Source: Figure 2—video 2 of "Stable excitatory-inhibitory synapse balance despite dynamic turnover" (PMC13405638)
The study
The authors build fluorescent reporters, long-term live imaging and tracking software to follow pre- and postsynaptic compartments in primary mouse hippocampal neurons.

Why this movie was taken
It illustrates the tracking and track classification. Neurons carry lentiviral HaloTag-Syb2 (presynaptic, JF646 dye, magenta) and mClover3-Homer1c (excitatory postsynaptic). A paired Syb2/Homer1c punctum is called a synapse. No drug or mutation is described; culture age is not stated for this clip. Confocal stacks of three planes were flattened and drift-corrected; one image every 5 min for about 15 h. The clip shows segments one after another: tracks on individual channels, then tracks coloured by category; the clock (HH:MM) probably restarts with each segment. Crosshairs are current positions, trails the previous 30 frames (2.5 h). Category colours: magenta transient (under 20% of the session), blue stable (over 95%); in between, green nascent (absent at start, present at end), red eliminated (the reverse), yellow turnover (other intermediate tracks). Scale bar 5 µm.

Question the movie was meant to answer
How do presynaptic puncta, postsynaptic puncta and their pairs move and persist over the session, and can each be tracked and classified?

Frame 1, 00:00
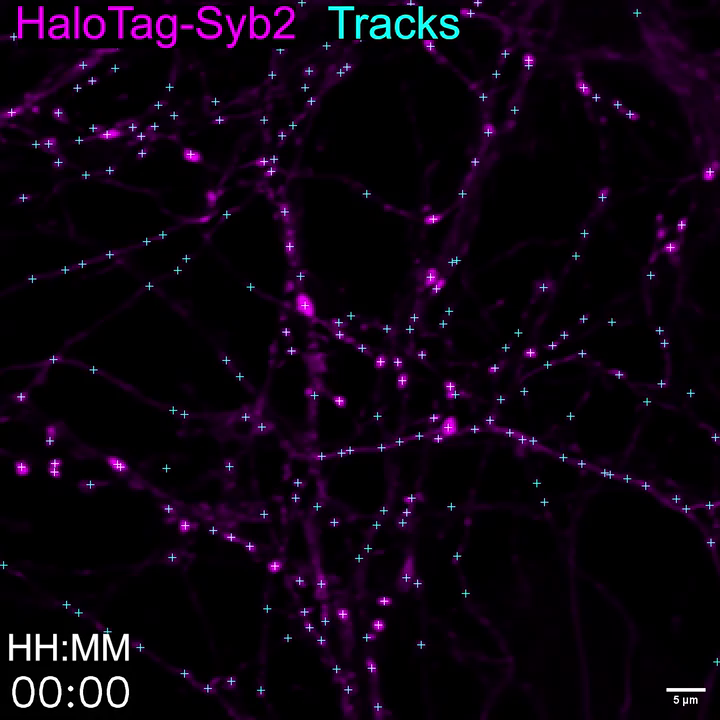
These cultured hippocampal neurons have built a mesh of thin axons, along which synaptic vesicles gather into boutons. HaloTag-Syb2 labels synaptobrevin-2, the vesicle SNARE that pairs with SNAREs on the plasma membrane to drive transmitter release. At excitatory synapses a bouton faces a dendritic density scaffolded by proteins such as Homer1c, which this segment does not show, so a Syb2 punctum here is a presynaptic candidate rather than a confirmed synapse.

Axons already carry many vesicle clusters at the start of the session: Syb2 sits in beads strung along single fibres and crowded where neurites bundle, as expected of en passant boutons. The clusters differ greatly in Syb2 content, from a few large, bright ones to many barely above the shaft. The large ones probably hold big vesicle pools or several merged boutons; the dim ones could be small boutons or vesicle packets in transit. Fainter Syb2 between beads fits protein on the axonal membrane or on mobile vesicles.

The crosshairs mark detected puncta, dim ones included, but with no trails yet, one frame cannot separate anchored boutons from moving packets. Following them every 5 minutes for about 15 hours will test which stay, drift, appear or vanish.

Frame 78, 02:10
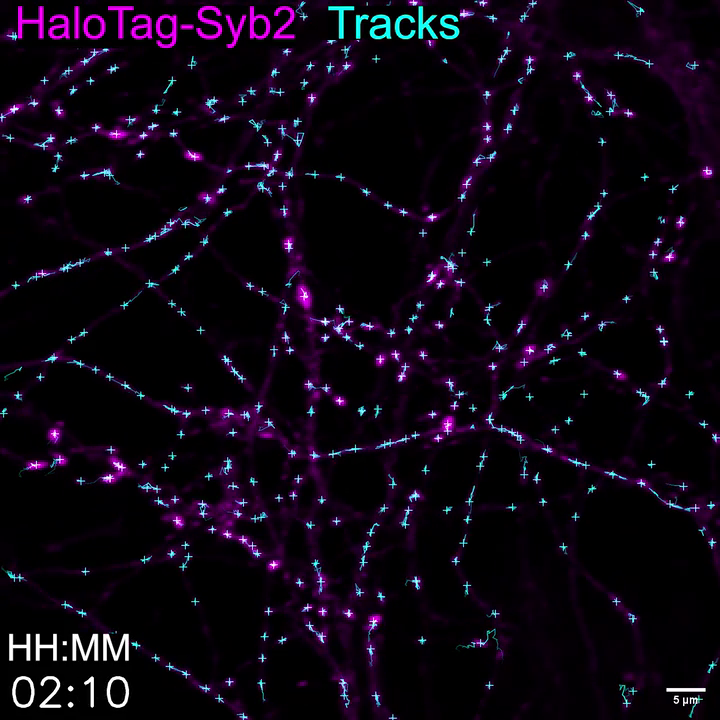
Most large vesicle clusters hold their place for two hours while many smaller ones shift along their axons, suggesting that boutons are anchored to different degrees. The brightest Syb2 clusters on the central bundle persist with short trails, whereas dim puncta on thin axons leave trails of up to a few micrometres, mostly parallel to the fibre. That direction fits vesicles moving within the axon, probably by exchange or slow creep of small clusters. Motor-driven packets pause often but move at about 0.2 µm/s in cultured cortical axons (PMC4049477), so one that kept running would cover tens of micrometres between images and escape this tracking. Mislinked neighbours could also mimic sliding.

Brightness does not guarantee immobility: several bright clusters at the left shift by a micrometre or two relative to one another, perhaps because their flexible axon moves. A few puncta trace winding paths off the clear fibres, possibly on faint, mobile processes.

Crosshairs multiply, but this need not mean boutons formed: contrary to my earlier emphasis on dim puncta being detected, some obvious Syb2 beads lacked crosshairs at the start.

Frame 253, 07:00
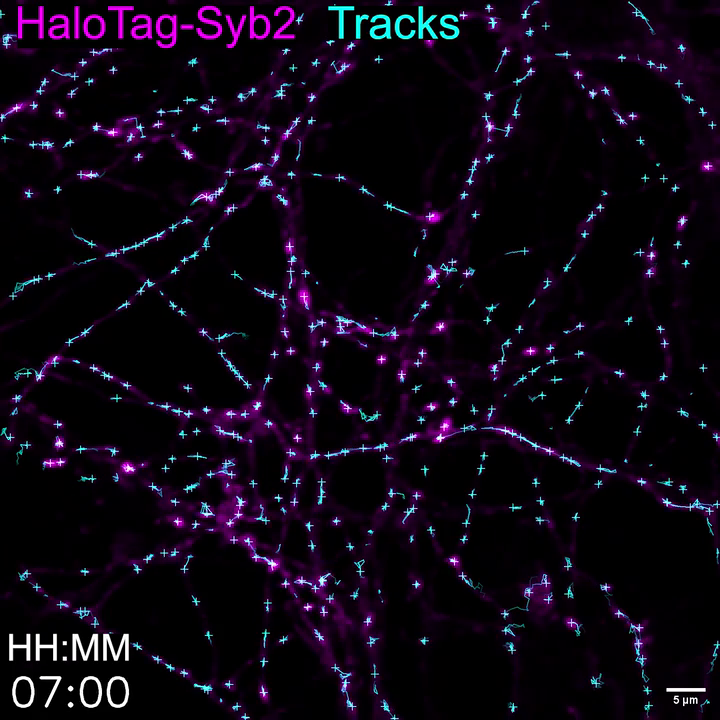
Over nearly five hours the axons keep their overall layout and many boutons persist, while the vesicle content of individual sites is remodelled. The bright Syb2 clusters on the central bundle remain. On a thin axon in the lower centre, a punctum that was dim brightens steadily without moving far, probably by capturing vesicles passing along the axon. A bright cluster right of centre fades to a faint spot, so large clusters are less uniformly durable than I implied; vesicle dispersal or a focus shift could explain it.

The axons themselves also move. The long central one loses its sharp bend between about 04:30 and 05:20 and becomes a smooth arc, its beads moving with it. A neighbouring neurite pulling on it probably let go, so some bouton displacement is axon movement.

At lower right a diffuse Syb2 patch appears around 05:20, then yields tangled tracks, possibly from a mobile growth cone or other process entering focus; these need not be synaptic.

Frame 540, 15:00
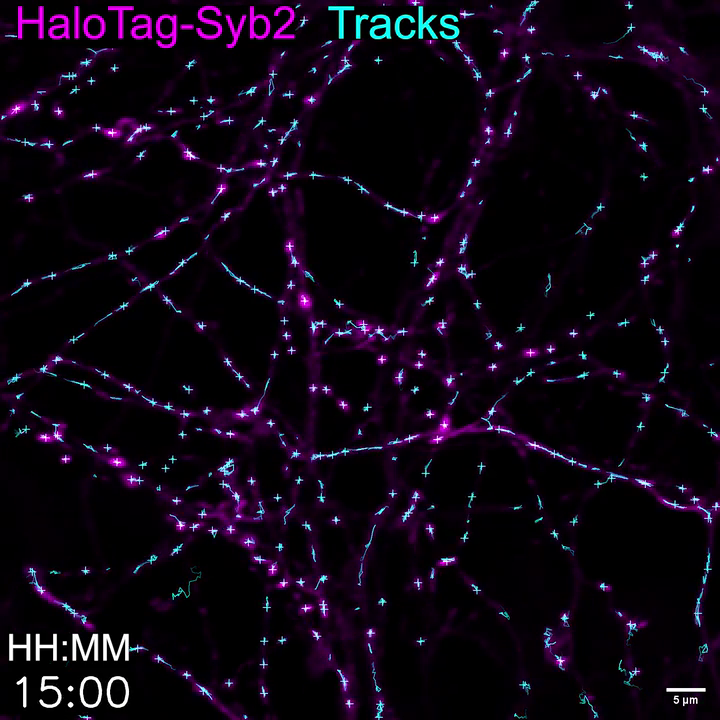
The network settles into a mixed state in which many boutons persist while some axons gain or lose sites. Bright Syb2 clusters on the central bundle and near the long axon hold their places through 15:00, so their vesicle pools are probably kept in place even as individual vesicles and proteins exchange. The long axon, after its earlier release, keeps much the same course.

A fibre in the upper right gradually loses about half of its tracked beads, whereas a string of puncta lines up at the right edge, present by about 11:00 and still gaining members until about 14:00. Syb2 alone cannot separate bouton loss and gain from axons retracting, arriving or changing focus.

The diffuse lower-right patch persists, reshaping repeatedly and shifting about 8 µm in two slow moves. That favours a mobile process over a brief focus artefact, but a largely stalled growth cone or local tangle fits better than a steadily advancing one.

Tracked puncta fall by about a quarter across the whole field after 14:00, including on the long axon, although Syb2 stays as bright as before. That drop probably reflects detection near the session's end rather than bouton loss.

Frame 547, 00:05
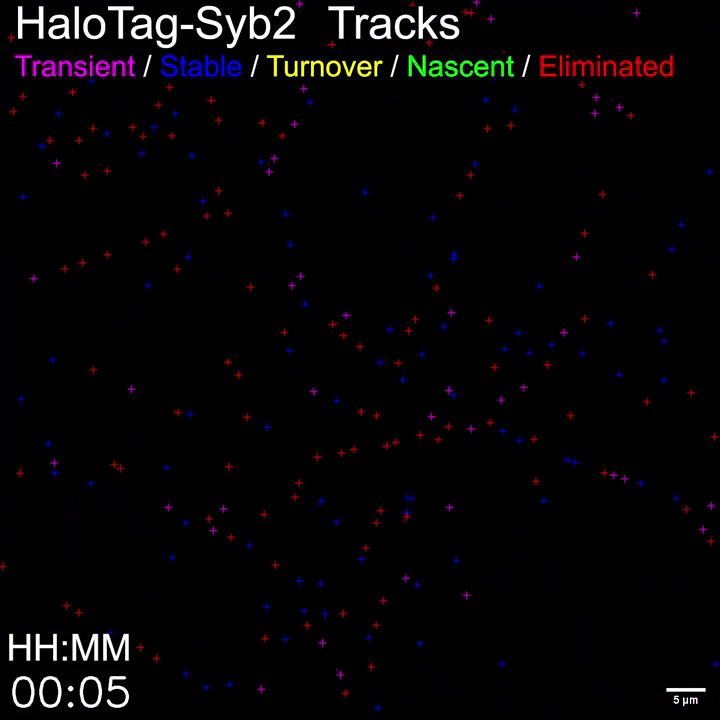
The clip returns to the start of the session and labels each presynaptic punctum with its later fate, so no biological change happens here. The starting population splits mainly into stable and eliminated sites in roughly similar numbers, with fewer transient ones. Nascent sites are missing by definition, since they form later.

Stable marks coincide with several bright Syb2 clusters still present at 15:00, including one on the central bundle, supporting anchored vesicle pools there. The upper-right fibre carries eliminated and transient marks but also a stable one, fitting its partial rather than complete loss of beads.

Eliminated does not always mean that a bouton was dismantled. Nearly every starting punctum on the left half of the long axon is classed this way, as is a row on an upper-left axon, yet both axons still carried Syb2 and tracked puncta at 15:00. Their vesicle clusters may have dispersed and been replaced, but axon movement breaking track identity, or late detection dropout, is at least as plausible.

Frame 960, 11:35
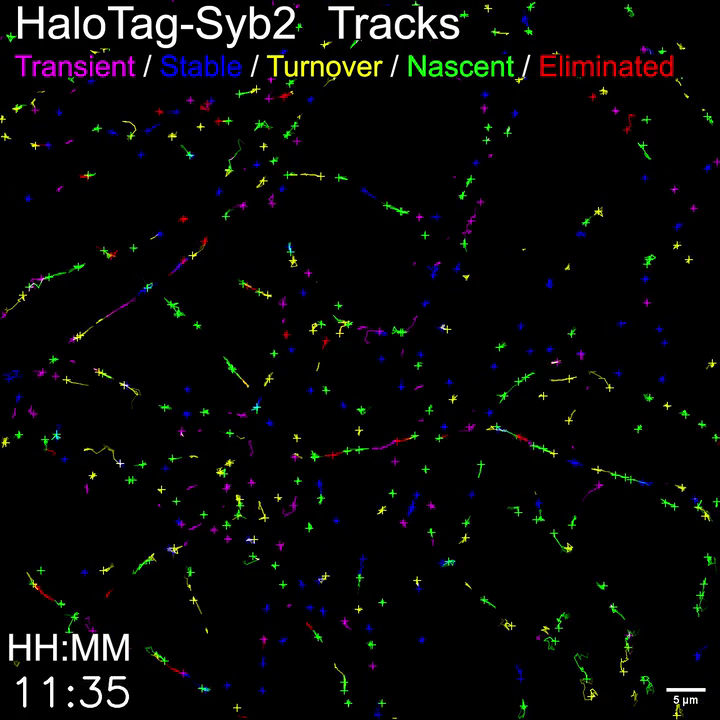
Part of the presynaptic population holds steady while the rest is gradually replaced. Stable Syb2 sites persist with mostly short trails, fitting anchored vesicle pools. Eliminated sites drop out over hours rather than all at once, nascent ones accumulate from the second hour onward, and turnover sites are most prominent mid-session. Those directions follow partly from the category definitions; the gradual timing does not.

On the left half of the long axon, nascent and transient tracks appear among the eliminated ones by about 05:35–06:45, and all three interleave along the same line by 11:35. Several eliminated tracks survive past 07:45, so the axon's straightening near 05:00 did not break most of them, weakening my earlier suggestion. Vesicle clusters probably dispersed and re-formed along a surviving axon, though identity swaps between neighbouring beads remain possible.

Turnover concentrates in the crowded lower-left neurites, probably among small, weakly anchored clusters or faint puncta crossing detection. At lower right, winding nascent and turnover trails fit a mobile process, so "nascent" there need not mean a new synapse.

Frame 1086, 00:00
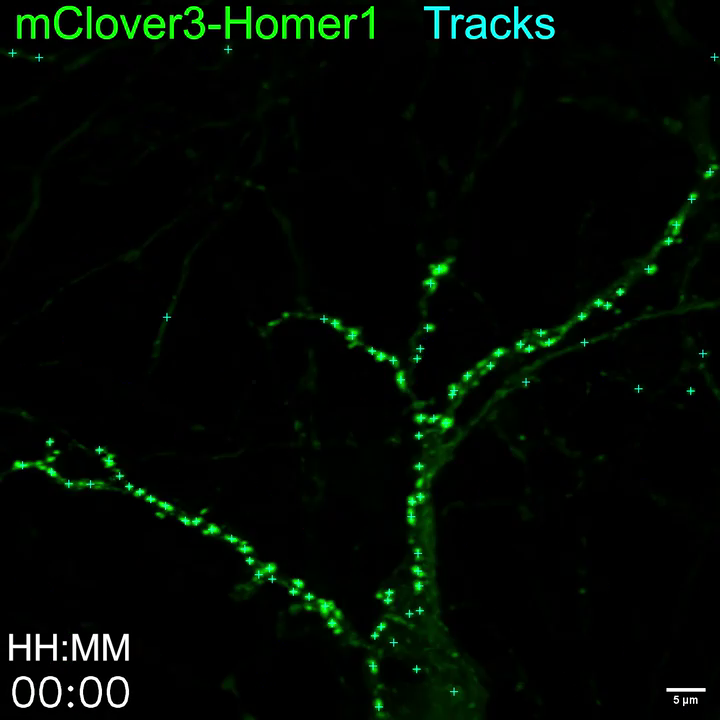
The view now switches to the receiving side, at the start of the session. One strongly labelled neuron, its soma at the lower edge, has packed Homer1c into dense puncta every micron or two along its branching dendrites. Homer1c links receptor complexes and actin in the postsynaptic density, so these are probably excitatory sites, on spine heads or the shaft. Fainter signal filling the soma and trunk fits unassembled Homer1c. Neighbouring dendrites are only faintly marked, probably from low expression.

Axons far outreach this neuron: most Syb2 puncta, including much of the long axon, lie away from its bright dendrites. They may contact poorly labelled cells, be inhibitory, or be mobile vesicle clusters.

Before the switch, stable Syb2 sites held to 14:25 while turnover marks thinned and transient ones increased. That need not mean faster remodelling: turnover sites must vanish before the end, and boutons formed after about 12:00 last too briefly to escape the transient class.

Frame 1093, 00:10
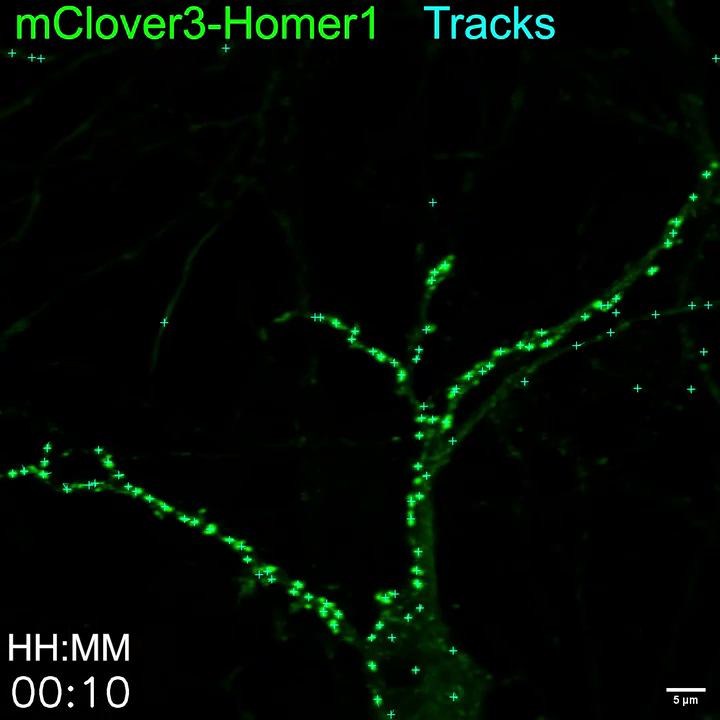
The postsynaptic scaffolds hold their positions over these ten minutes, while the thinnest dendrite ends already flex. Along the main left dendrite and the trunk, the same Homer1c puncta keep their order and spacing, with almost no trail, as expected of densities anchored in the dendrite's actin and membrane scaffold. At the forked left tip, neighbouring puncta shift together by up to about 1 µm. That suggests the slender branch is bending and carrying its densities, rather than scaffolds sliding along it, although small focus changes could contribute.

Crosshairs appear along the dim right-hand dendrite without matching bright new puncta, so they more likely mark faint Homer1c crossing the detection threshold than synapses assembled in minutes. Marks over the soma also sit on weak, diffuse signal and need not be synaptic. Ten minutes is too short to judge turnover; persistence over the coming hours will show how durable these scaffolds are.

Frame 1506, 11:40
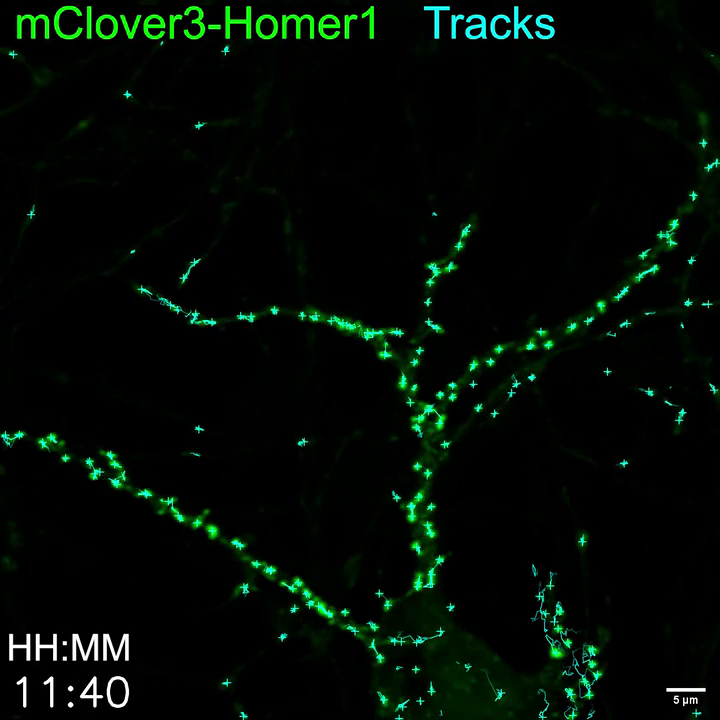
The neuron keeps most of its excitatory scaffolds while still building dendrite. Homer1c puncta persist in rows along the main left and right dendrites, with mostly short trails, consistent with anchored densities, though individual identities are hard to prove where they crowd.

The left branch of the central fork grows in bursts. Its tip wavers and draws back slightly until about 02:00, extends 5–6 µm by 03:20, holds, gains a similar length between 04:20 and 05:00, rests until nearly 08:00, then advances again until 09:40. The net gain is about 18 µm. Microtubules and actin probably drive this extension, while Homer1c puncta populate the new shaft behind the tip. Long trails near the tip suggest scaffolds still settling or carried by growth. The fork's middle branch lengthens by about 5 µm.

The trunk, initially lined on one edge, acquires puncta on its other edge, by assembly or slight rotation.

The soma's right margin ruffles and spreads from about 01:40, and by 03:00 a Homer1c-rich process has formed beside it, which extends further by 05:50 and stays restless. It lies next to where the lower-right Syb2 patch gathered from about 05:00, so my purely presynaptic growth-cone reading was too narrow; dendritic and axonal processes may be meeting there.

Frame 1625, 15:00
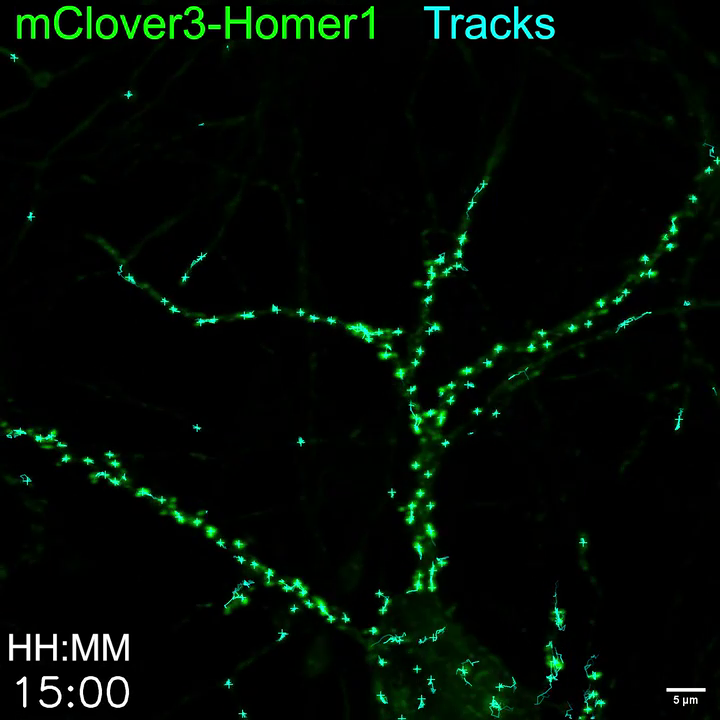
The neuron holds its established excitatory scaffolds in place while growing new dendrite. Homer1c puncta on the trunk and main dendrites largely keep their order with short trails, so elongation at the tips leaves proximal densities mostly undisturbed.

Growth shifts between branches. The fork's middle branch is nearly still until about 12:50, then lengthens. By 15:00 puncta lie about 6 µm beyond its earlier end, and a faint shaft continues further, though part of this could be an older neurite underneath. The left branch had only paused: late in the interval it advances roughly another 9 µm. Both ends carry dim, sparsely punctate Homer1c, suggesting that shaft precedes scaffold assembly.

Beneath the main left dendrite, one punctum becomes a short, mobile cluster by about 13:20. From about 14:00 it casts out a thin filament several micrometres long, which has withdrawn by 15:00, probably a protrusion or side branch exploring its surroundings.

The restless process beside the soma loses many tracks and resolves into two strands, probably by partial withdrawal or rearrangement. Tracks also disappear from faint right-hand neurites, where weak detection is as plausible as scaffold loss.

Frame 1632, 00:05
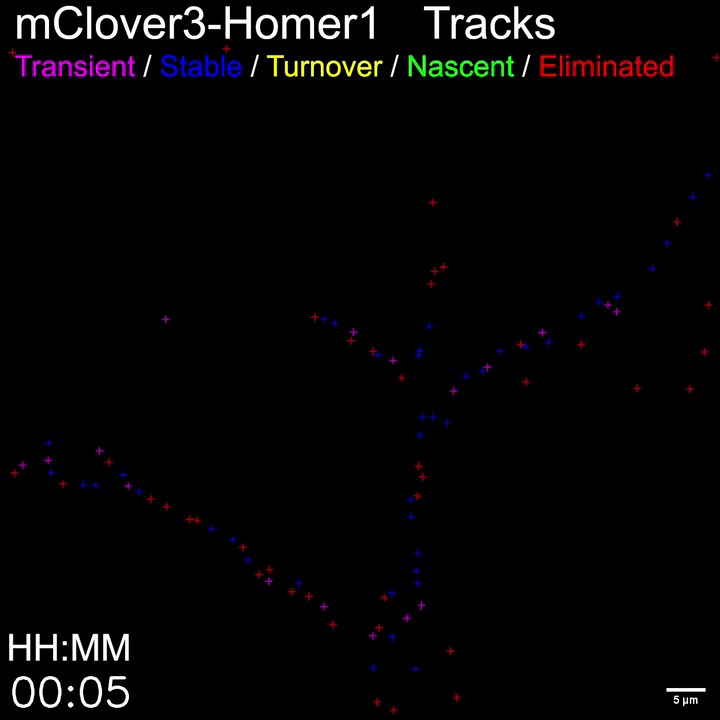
The clip returns to the session's start and labels each postsynaptic punctum with its later fate, so no biological change happens here. Roughly 40% of the starting Homer1c sites are stable and a similar share eliminated, with fewer transient. This weakens my statement that the neuron keeps most of its scaffolds: the dendrites stay populated, but many individual tracks do not last.

Stable sites line much of the trunk, its first branch point and the main right dendrite, fitting firmly anchored densities. The trunk's lower part starts with one row, supporting later gain on its other edge. The fork's left branch carries sites only near its base, consistent with later outgrowth.

Eliminated sites slightly outnumber stable ones along the main left dendrite and occupy the outer middle fork, yet both hold many puncta at 15:00. Scaffolds were probably replaced locally, though crowding or dendrite movement could have broken tracks. Over the soma and faint right-hand neurites, elimination may simply reflect weak signal.

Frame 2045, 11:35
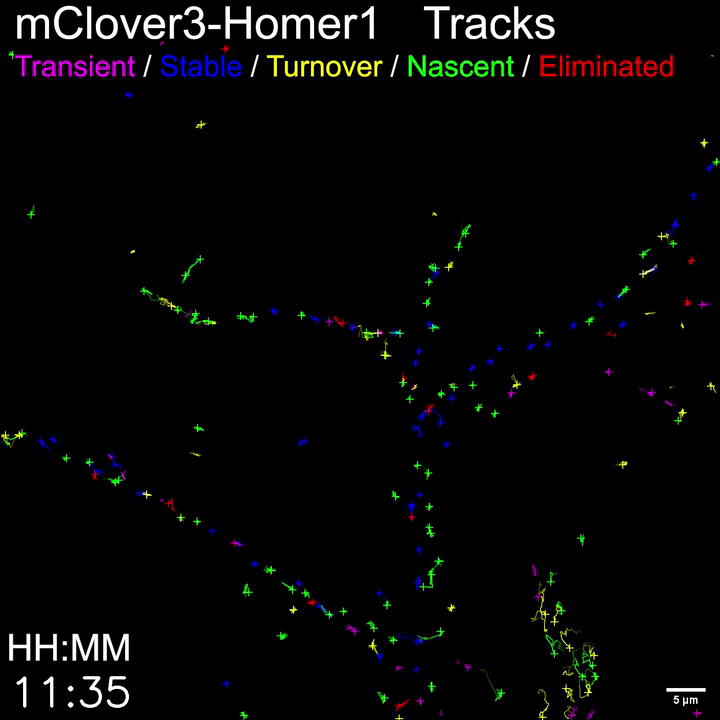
The neuron replaces many excitatory scaffolds gradually while keeping a stable set on the same dendrites. Along the main left dendrite and middle fork, eliminated Homer1c sites drop out over hours and nascent ones fill in among the stable sites. This fits local scaffold loss and assembly better than one dendrite movement breaking every track, though crowded neighbours could still swap identity.

On the trunk, nascent sites appear along the opposite edge mainly between 04:00 and 07:45, then persist, while the stable row stays on its original edge. That favours assembly over the rotation I had considered.

The growing left fork branch carries mostly nascent sites, with turnover ones near its tip, as expected of young, partly anchored scaffolds. One stable site, first marked at about 00:35 near the branch's original end, stays within about a micrometre of that place while some 18 µm of new dendrite forms beyond it. The branch therefore lengthens by growth at its end rather than by stretching its older shaft, which leaves established scaffolds where they are.

Beside the soma, the restless process holds winding turnover and nascent tracks, so its Homer1c clusters are probably weakly anchored.

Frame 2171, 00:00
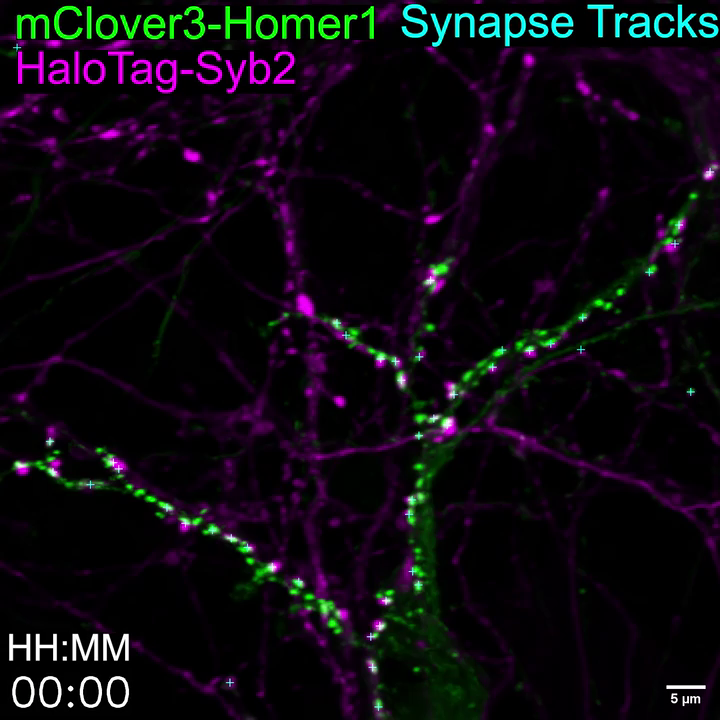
The neuron's Homer1c scaffolds can now be matched to axons, and only some have a labelled partner. The view returns to the session's start, with about 45 marked pairs strung along the bright dendrites. There, Syb2 abuts or overlaps Homer1c, as expected of a bouton facing an excitatory density across a cleft too narrow to resolve. Large pairs sit at the trunk's first branch point and on the middle fork.

Many Homer1c puncta on the main dendrites lack a mark, probably because their axons carry little reporter or because those scaffolds are unpaired. Conversely, bright Syb2 clusters away from these dendrites are unmarked, so a large vesicle pool alone does not identify a synapse here. The few marks off the bright dendrites could be weakly labelled contacts or chance overlap.

Before the switch, stable scaffolds held to 14:25 while eliminated ones dwindled. Transient sites appeared at the advancing middle-fork tip by 13:55; "transient" there may simply mean too young to classify.

